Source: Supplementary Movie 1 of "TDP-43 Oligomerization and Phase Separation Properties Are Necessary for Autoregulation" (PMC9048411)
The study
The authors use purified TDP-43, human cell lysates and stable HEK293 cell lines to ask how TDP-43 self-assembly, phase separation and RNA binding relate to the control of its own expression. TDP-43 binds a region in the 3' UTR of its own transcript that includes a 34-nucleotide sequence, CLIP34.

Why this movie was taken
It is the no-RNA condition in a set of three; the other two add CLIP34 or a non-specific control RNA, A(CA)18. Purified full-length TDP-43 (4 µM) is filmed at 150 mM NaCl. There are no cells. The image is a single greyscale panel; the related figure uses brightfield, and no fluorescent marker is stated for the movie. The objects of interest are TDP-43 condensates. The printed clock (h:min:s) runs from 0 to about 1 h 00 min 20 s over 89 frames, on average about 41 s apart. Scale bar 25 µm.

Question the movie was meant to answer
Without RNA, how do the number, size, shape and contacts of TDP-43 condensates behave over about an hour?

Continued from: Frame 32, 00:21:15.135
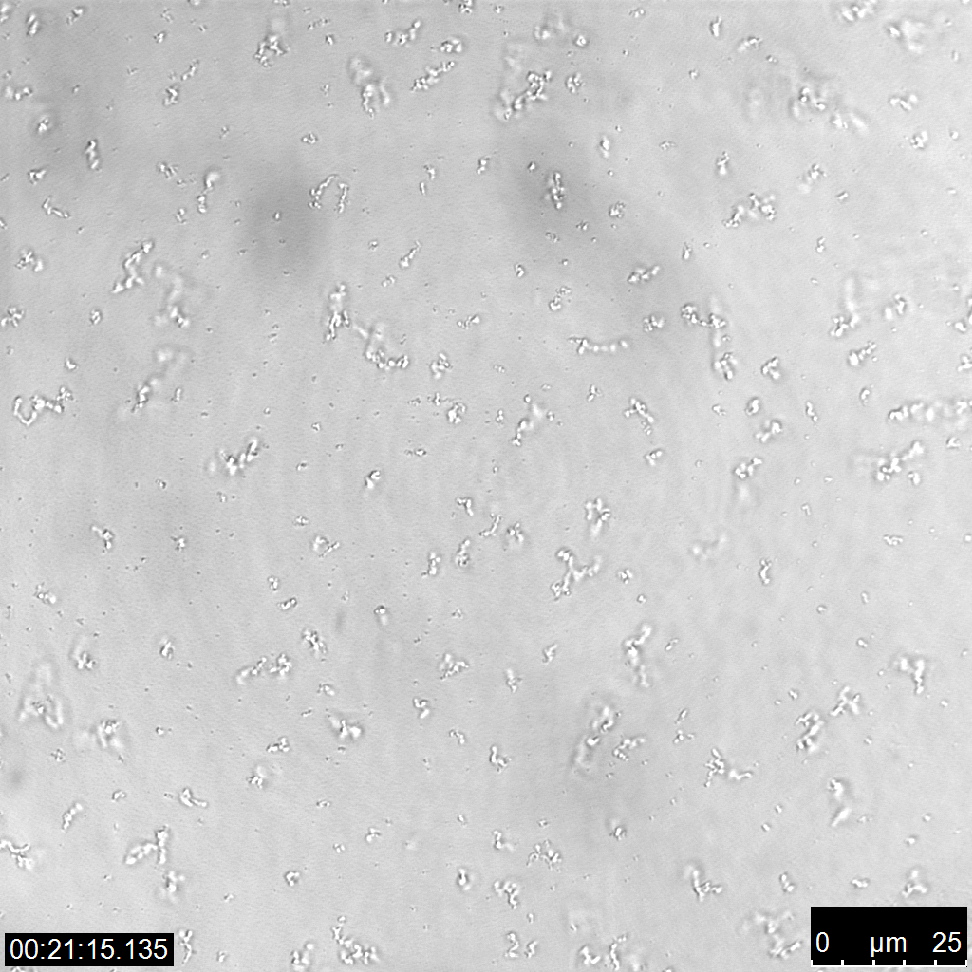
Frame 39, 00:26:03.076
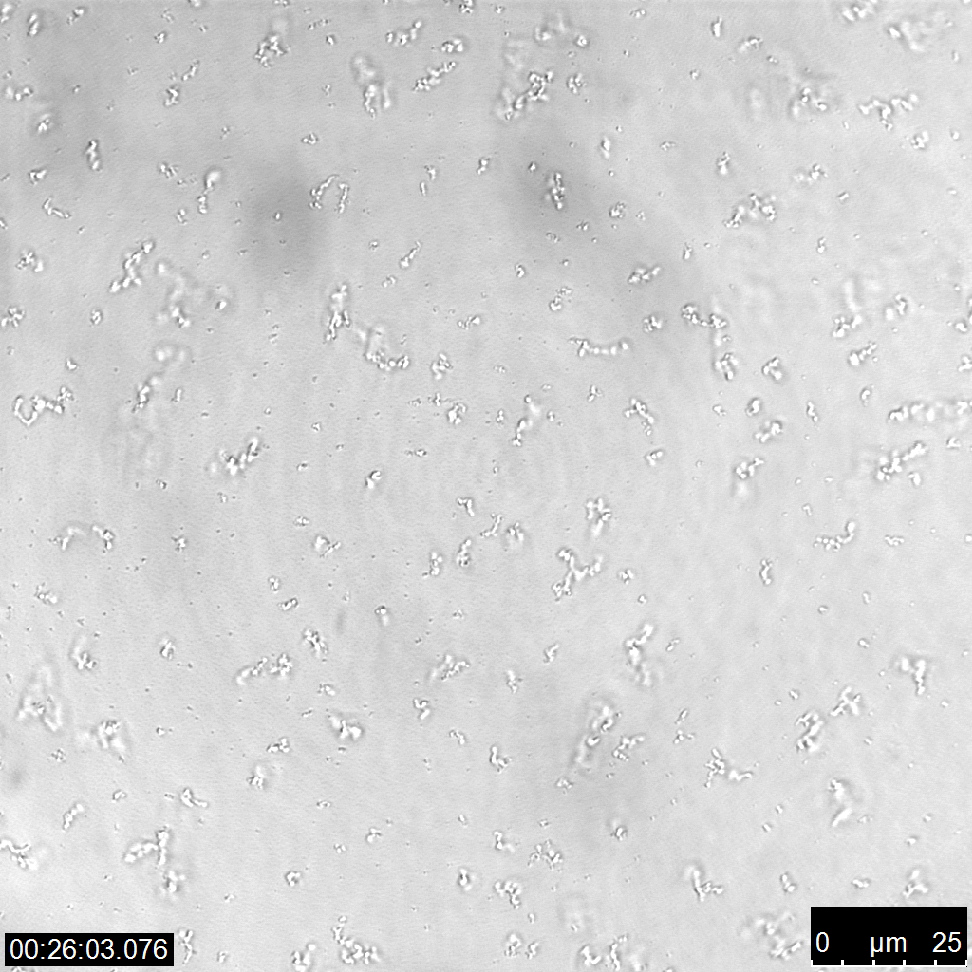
TDP-43 assembly is still limited by delivery: clusters drift in, settle and stick, then keep the shape they landed with. The clearest case is the blurred assembly right of centre, which was apparently carried about 20 µm sideways while sinking and came to rest within about 80 s, over a small resident, as a lobed, bent chain. Its outline has barely changed over the three and a half minutes since, so transport was fast while internal relaxation is too slow to see.

Other arrivals extended residents. Near the upper right, a newcomer joined or came down against a small cluster, giving a branched chain 9 to 10 µm long. At left, another lies beside a resident as an arched pair, still partly out of focus, so a bond there is only probable. The beaded chain keeps its length, though its beads look less distinct, which could be focus or slight local merging. The central bent rod is unrelaxed.

After these landings the field goes quiet: for about three minutes little new area is covered, only a fraction of that in the surge before 18 min, and the settled clusters neither compact nor spread. Large new blurred assemblies at left and upper right late in the interval show that the supply has not run out.

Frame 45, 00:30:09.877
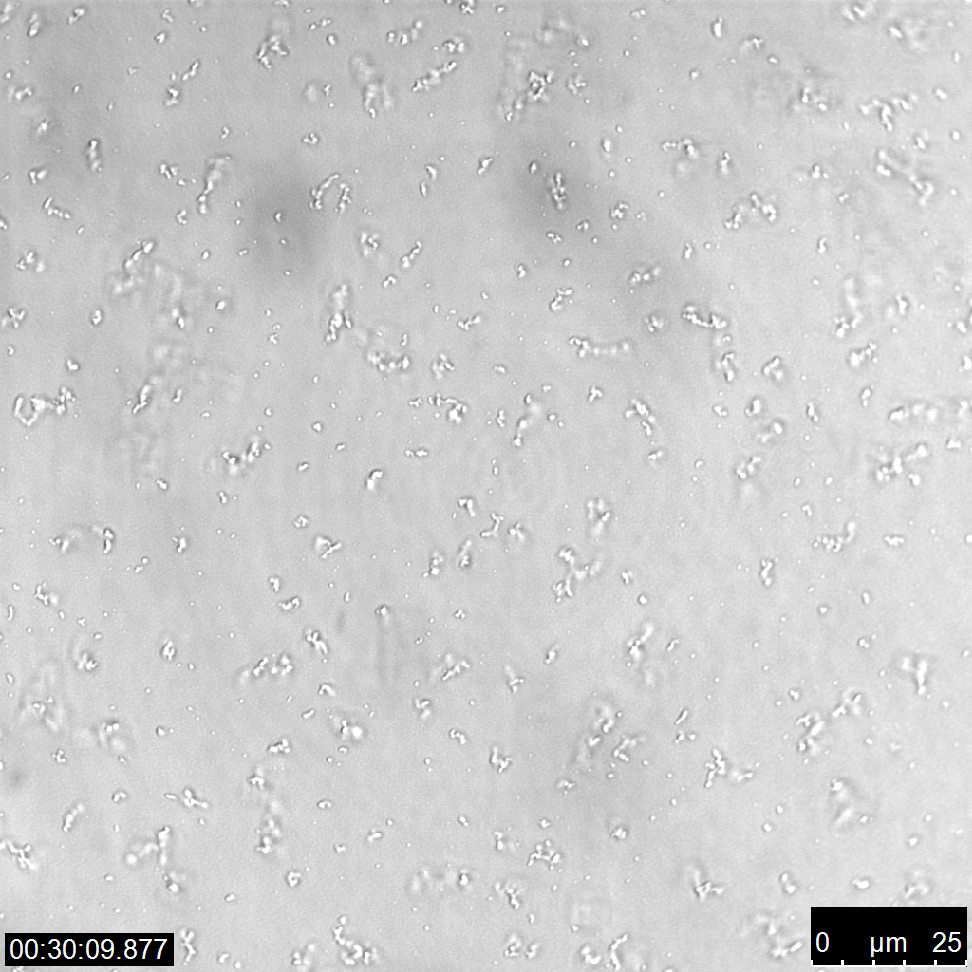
TDP-43 clusters are still growing by landing on residents and docking, and a freshly landed cluster keeps some freedom to swing before it locks in place. In the lower left, a large lobed assembly arrived against or beside a small resident within about 41 s, giving a chain roughly 12 µm long. Its free end swung further upright over the next 41 s, then the whole chain held its outline for nearly three minutes. Near the upper right, an open branched assembly about 12 µm long behaved the same way: it came into focus within about 80 s, shifted its arms once more, then held. Stiffening of contacts or added grip on the surface could explain that stop; no rounding followed.

New clusters also came into view left of the upper centre, and a short resident in the lower left gained a small body at one end. Settled chains and the central bent rod remain unrelaxed, and most raised assemblies stay put.

Single condensates look brighter and larger at the end, but together and abruptly in the last two steps, so this is a focus shift rather than growth; it also weakens the earlier impression that the finest bodies were disappearing.

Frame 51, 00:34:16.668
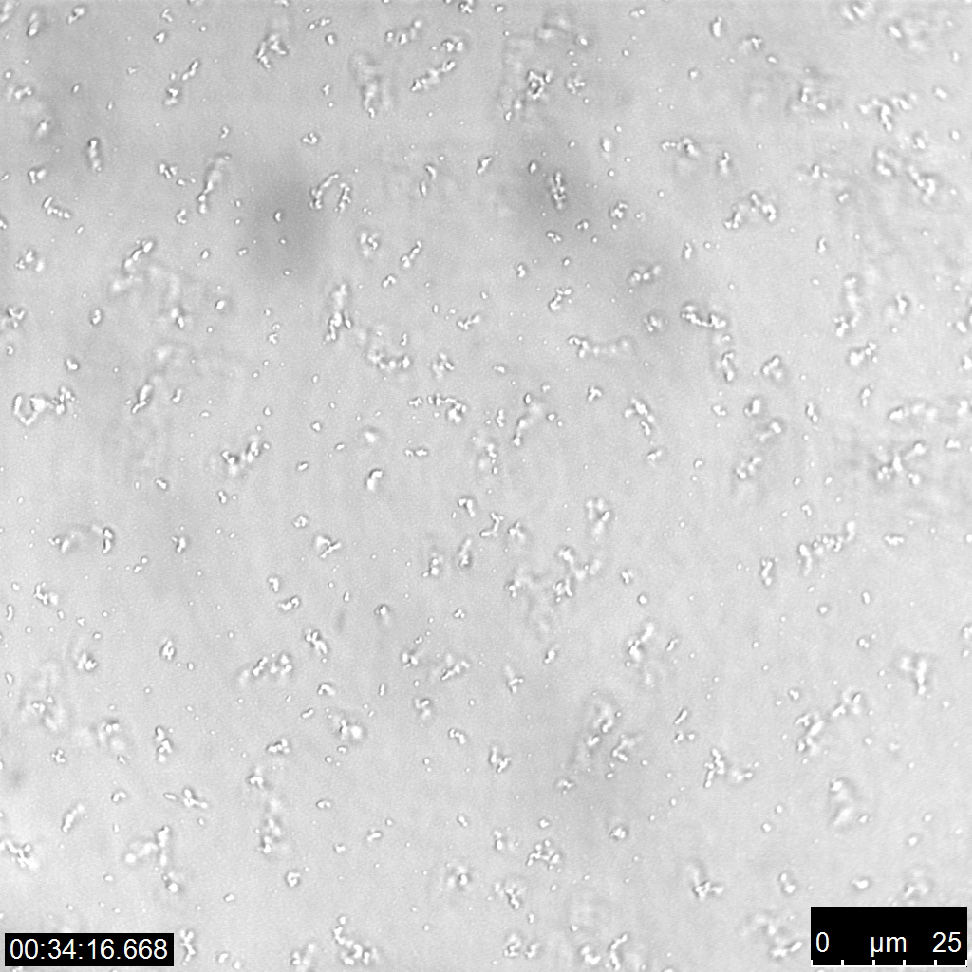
TDP-43 clusters are still growing by capture, and the contacts continue to lock without rounding. The clearest case is the lobed chain in the right-hand part of the field: within one 41 s step, about two minutes into this interval, it gained new lobes at its lower end. It lengthened from about 6.5 to between 11 and 12 µm and then held that outline for two minutes. Slow exchange of molecules would have enlarged it gradually, so an incoming cluster probably stuck on whole.

A larger, partly raised assembly came down beside the branched cluster just below centre within about 80 s. Its lower arm stays out of focus, so the bond is probable rather than proven. Lobed clusters have also appeared near the centre and in the lower left.

Most residents, including the central bent rod, are unchanged. Fresh blurred material overhead, including some around the branched cluster near the right edge in the last step, shows that delivery continues past half an hour.

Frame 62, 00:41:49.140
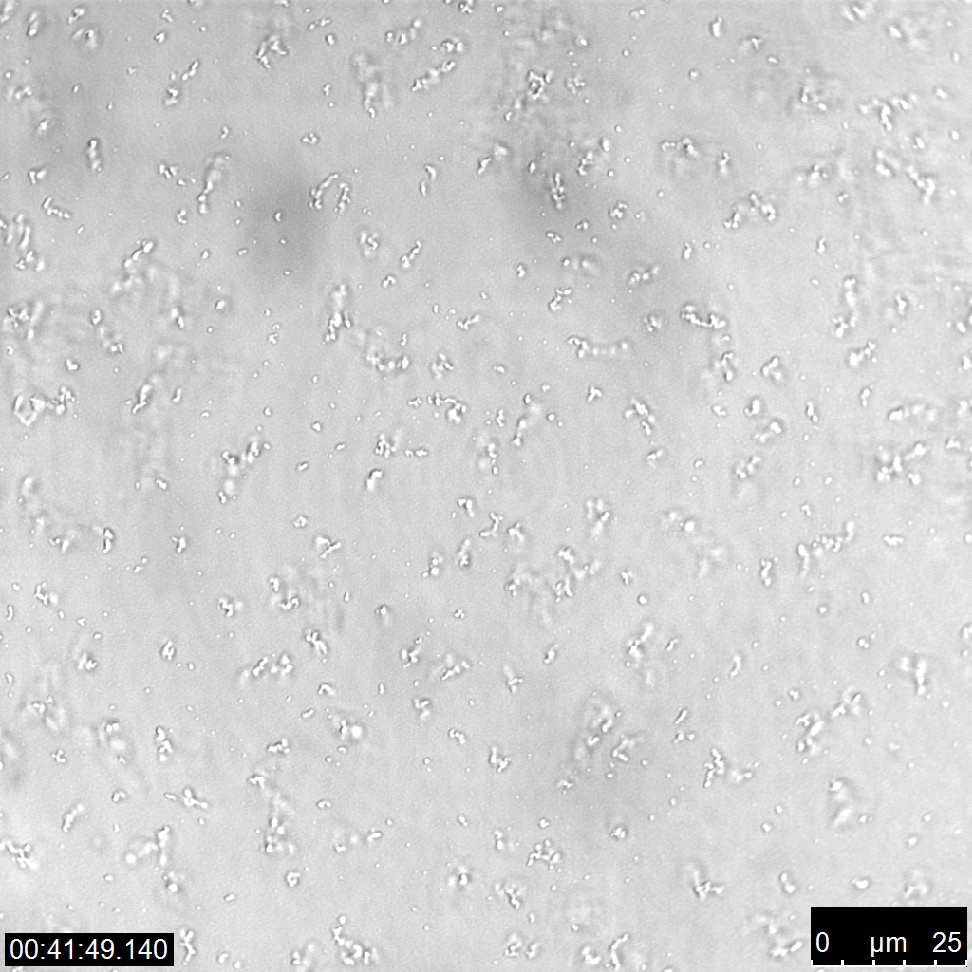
TDP-43 clusters are still being captured 40 minutes in, and the newcomers increasingly fill gaps between residents that do not themselves move. A bout of arrivals at the left edge, within about two minutes near the middle of this interval, extended one small resident cluster into a lobed structure about 9 µm long and brought partly raised lobes against another below it. A small body nearby gained a beaded tail soon afterwards. All three then held their outlines for about three minutes.

Left of the centre, a blurred body beside a short rod sharpened into a lobed cluster within about 80 s and has kept that form for more than six minutes. In the last 80 s, the slanted cluster left of centre gained lobes toward a small neighbour below, probably bridging them.

The central bent rod remains unrelaxed, and many isolated small condensates persist, so molecular exchange between bodies still produces no obvious coarsening. Fresh blurred assemblies right of centre suggest that supply from above continues.

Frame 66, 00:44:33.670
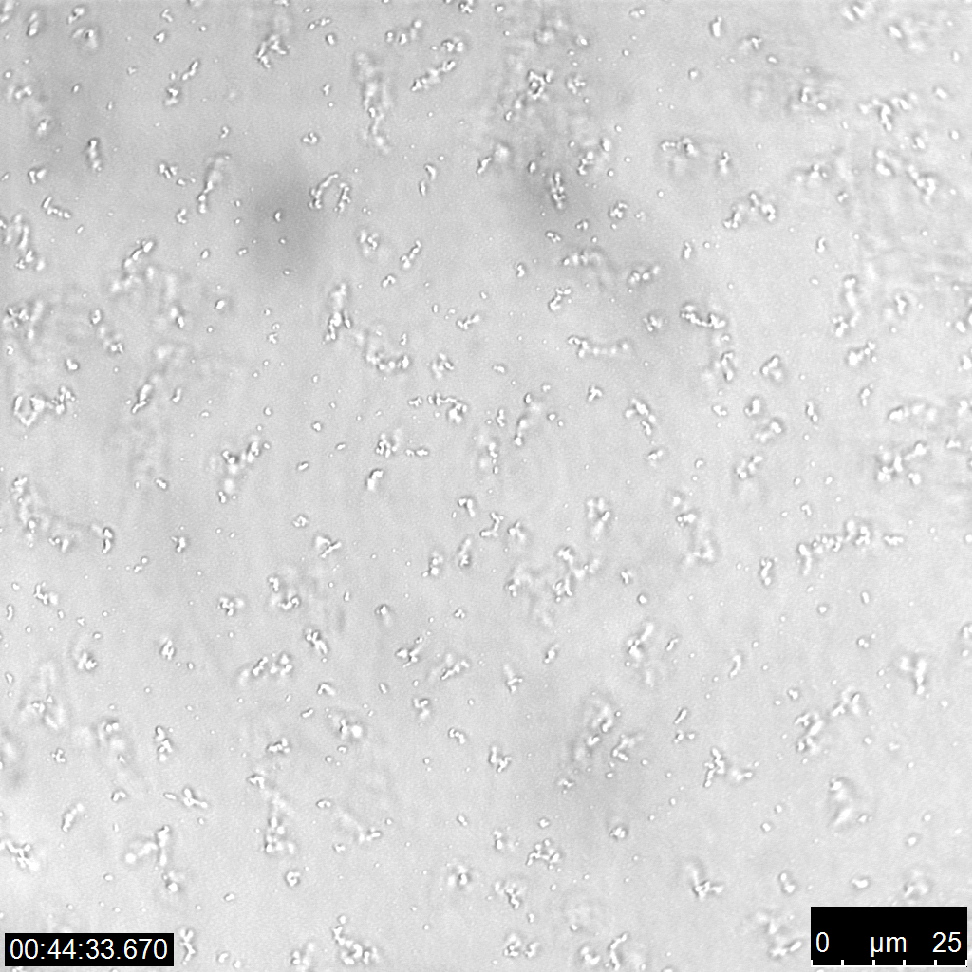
TDP-43 assemblies are still settling and docking as preformed, branched bodies. Of the two blurred masses right of centre, which I took as fresh supply, the upper came into sharp focus within about 41 s, while the lower took on a more definite outline but stays soft. They shifted together, roughly keeping their spacing, so they are probably parts of one assembly about 11 µm long that rests on one end with the other still raised, although the link between them is faint. Its open outline has changed little over the next two minutes.

Capture also extended residents. The lobed chain in the right-hand part of the field gained a knot of lobes at its upper end between about 41 and 82 s into the interval, nearly closing the gap to a small neighbour that did not move. Near the top, left of centre, another cluster acquired a lobed tail, reaching about 15 µm. Hazy bodies also sharpened into an arched chain right of the upper centre and a branched cluster at the left edge.

The central bent rod and most other chains keep their shapes, so adhesion still adds material without visible fusion. A new haze in the lower left suggests more is descending.

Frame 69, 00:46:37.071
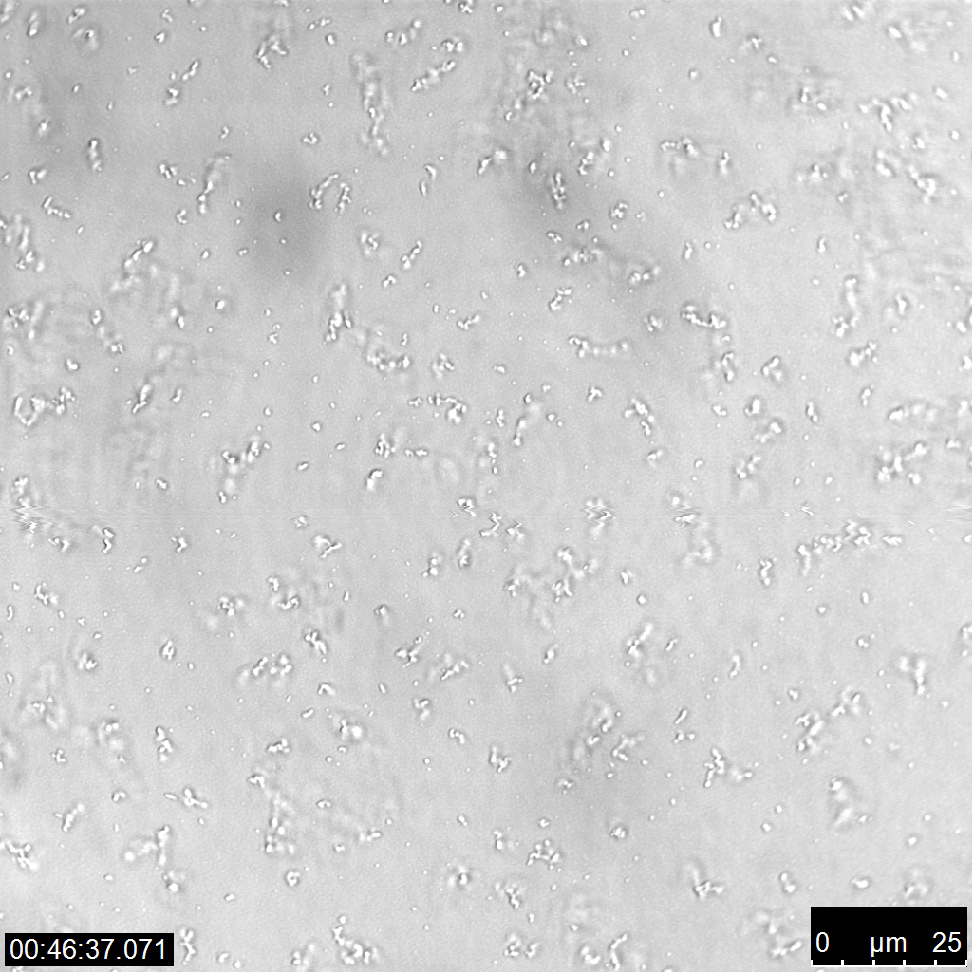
TDP-43 assembly is in a lull. Over two minutes no large cluster clearly lands, and nearly all chains, bridges and raised arms keep their positions and outlines. Delivery therefore seems to come in bouts, and without it the settled clusters neither compact nor coarsen visibly, as expected if their growth depends on capture and internal relaxation is very slow.

The clearest change is in the recently settled arched chain right of the upper centre. Its lobes now lie more nearly in a row, while its other limb has become a blurred arm reaching toward a neighbour. The chain probably pivoted or tilted on a loose attachment; a bond to that neighbour is unproven. Faint new haze near the centre and beside a small cluster in the lower left may be more material descending, but the lower-left haze noted earlier has not resolved into a landed cluster.

The jagged outlines across mid-field in the last frame are a scan disturbance, so the central bent rod's apparent zigzag is not a conformational change.

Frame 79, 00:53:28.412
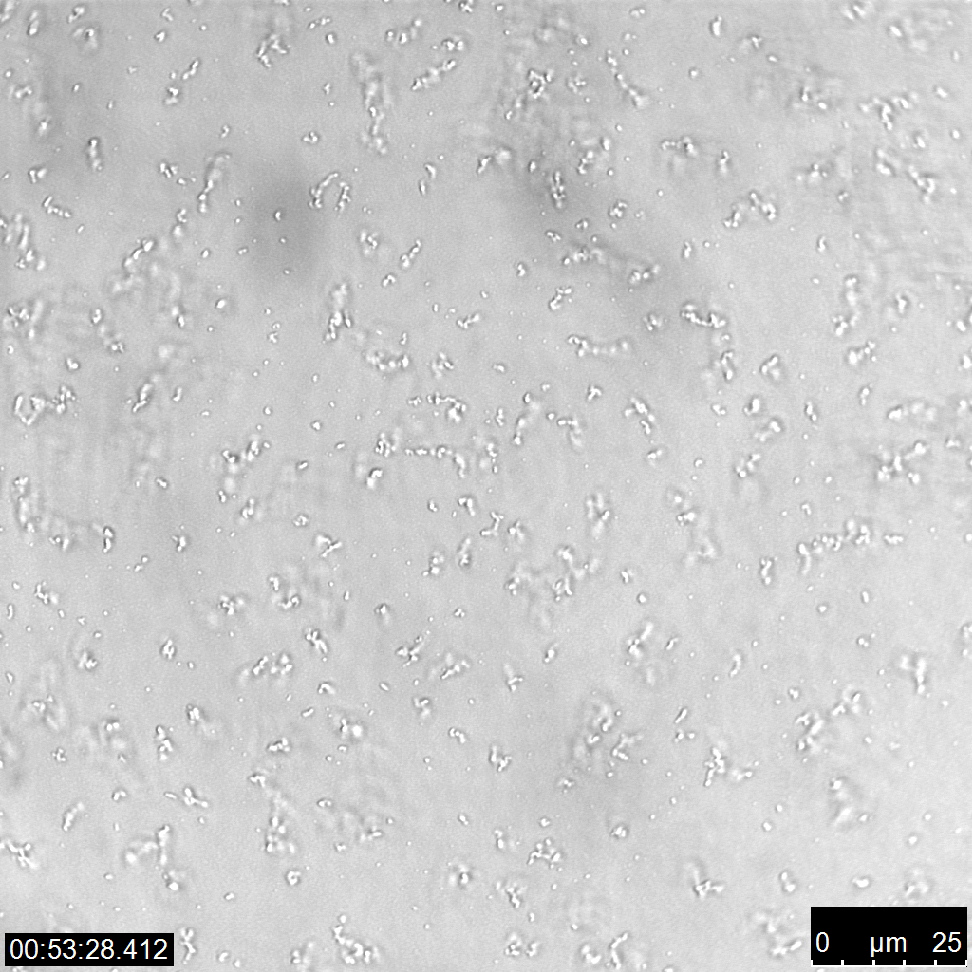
TDP-43 delivery has resumed after the lull, and new material is again bridging residents that stay where they are. The faint haze near the centre settled within about 41 s as a row of beads extending a resident cluster toward its neighbour. Counting the cluster just behind it, the row is about 15 µm long. It nearly closes the gap, and has kept its beads distinct for the next six minutes. Projection cannot prove a bond across the remaining gap, but neither partner was pulled inward.

Other arrivals include a curved chain of about 9 µm right of the upper centre, a lobed cluster above and right of the centre, and smaller clusters left of centre and in the lower left. They already look multi-lobed, consistent with assembly in suspension.

Most of the lower right is unchanged over seven minutes, with small condensates persisting beside large clusters, so coarsening by molecular exchange remains undetectable. The central bent rod is intact and still unrelaxed, confirming that its zigzag was a scan disturbance.

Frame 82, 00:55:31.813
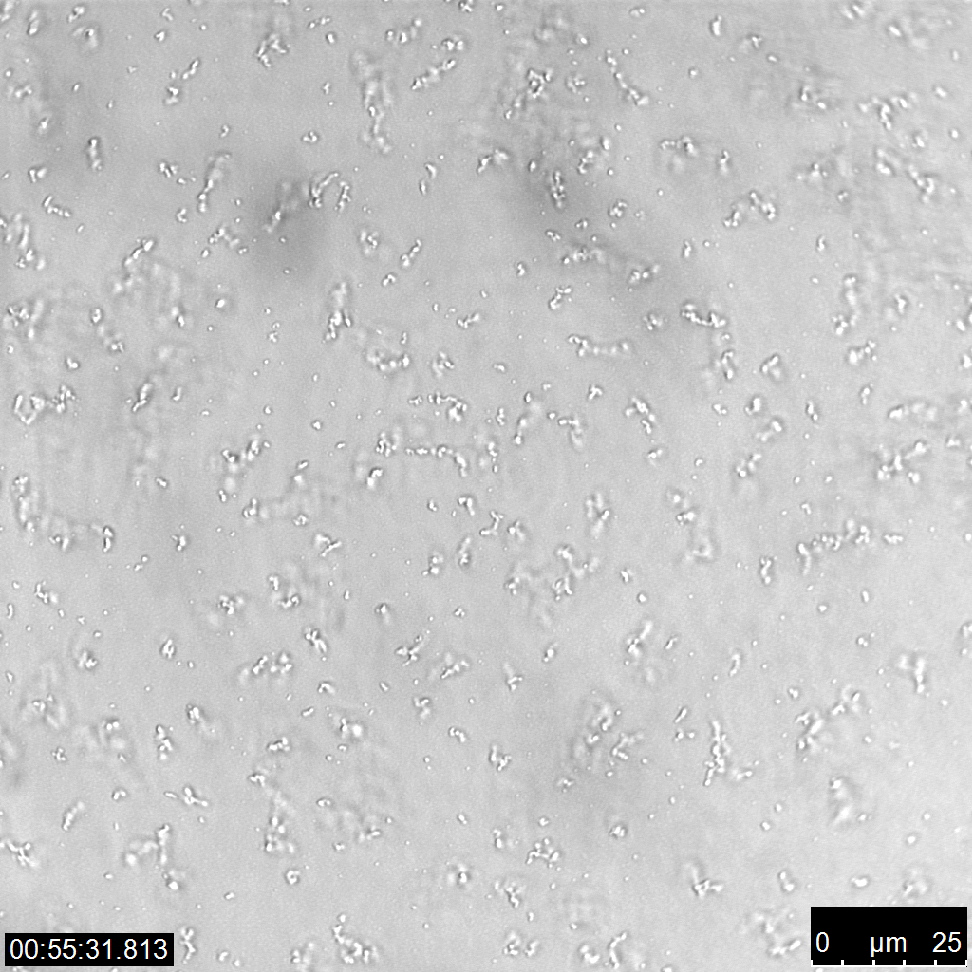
TDP-43 clusters are still being added in whole pieces after 55 minutes, and the contacts hold almost as soon as they form. In the lower right, a branched resident gained a knobbly arm within the first 41 s, lengthening from about 6 to 10 µm, and it kept that outline for the next 80 s. A captured rod is the likeliest source, although an arm already attached overhead could have swung down into focus.

At upper left, a lobed cluster about 9 µm long landed between roughly 41 and 82 s over a small resident condensate and beside the arched pair. Its upper end is still blurred, so bonds to these neighbours are only probable. A smaller lobed cluster also appeared nearby, and left of centre a short resident became a chain with a raised, hazy part.

The central bent rod and the beaded bridge near the centre are unchanged, so protein-protein adhesion without RNA still shows no visible relaxation toward round droplets.

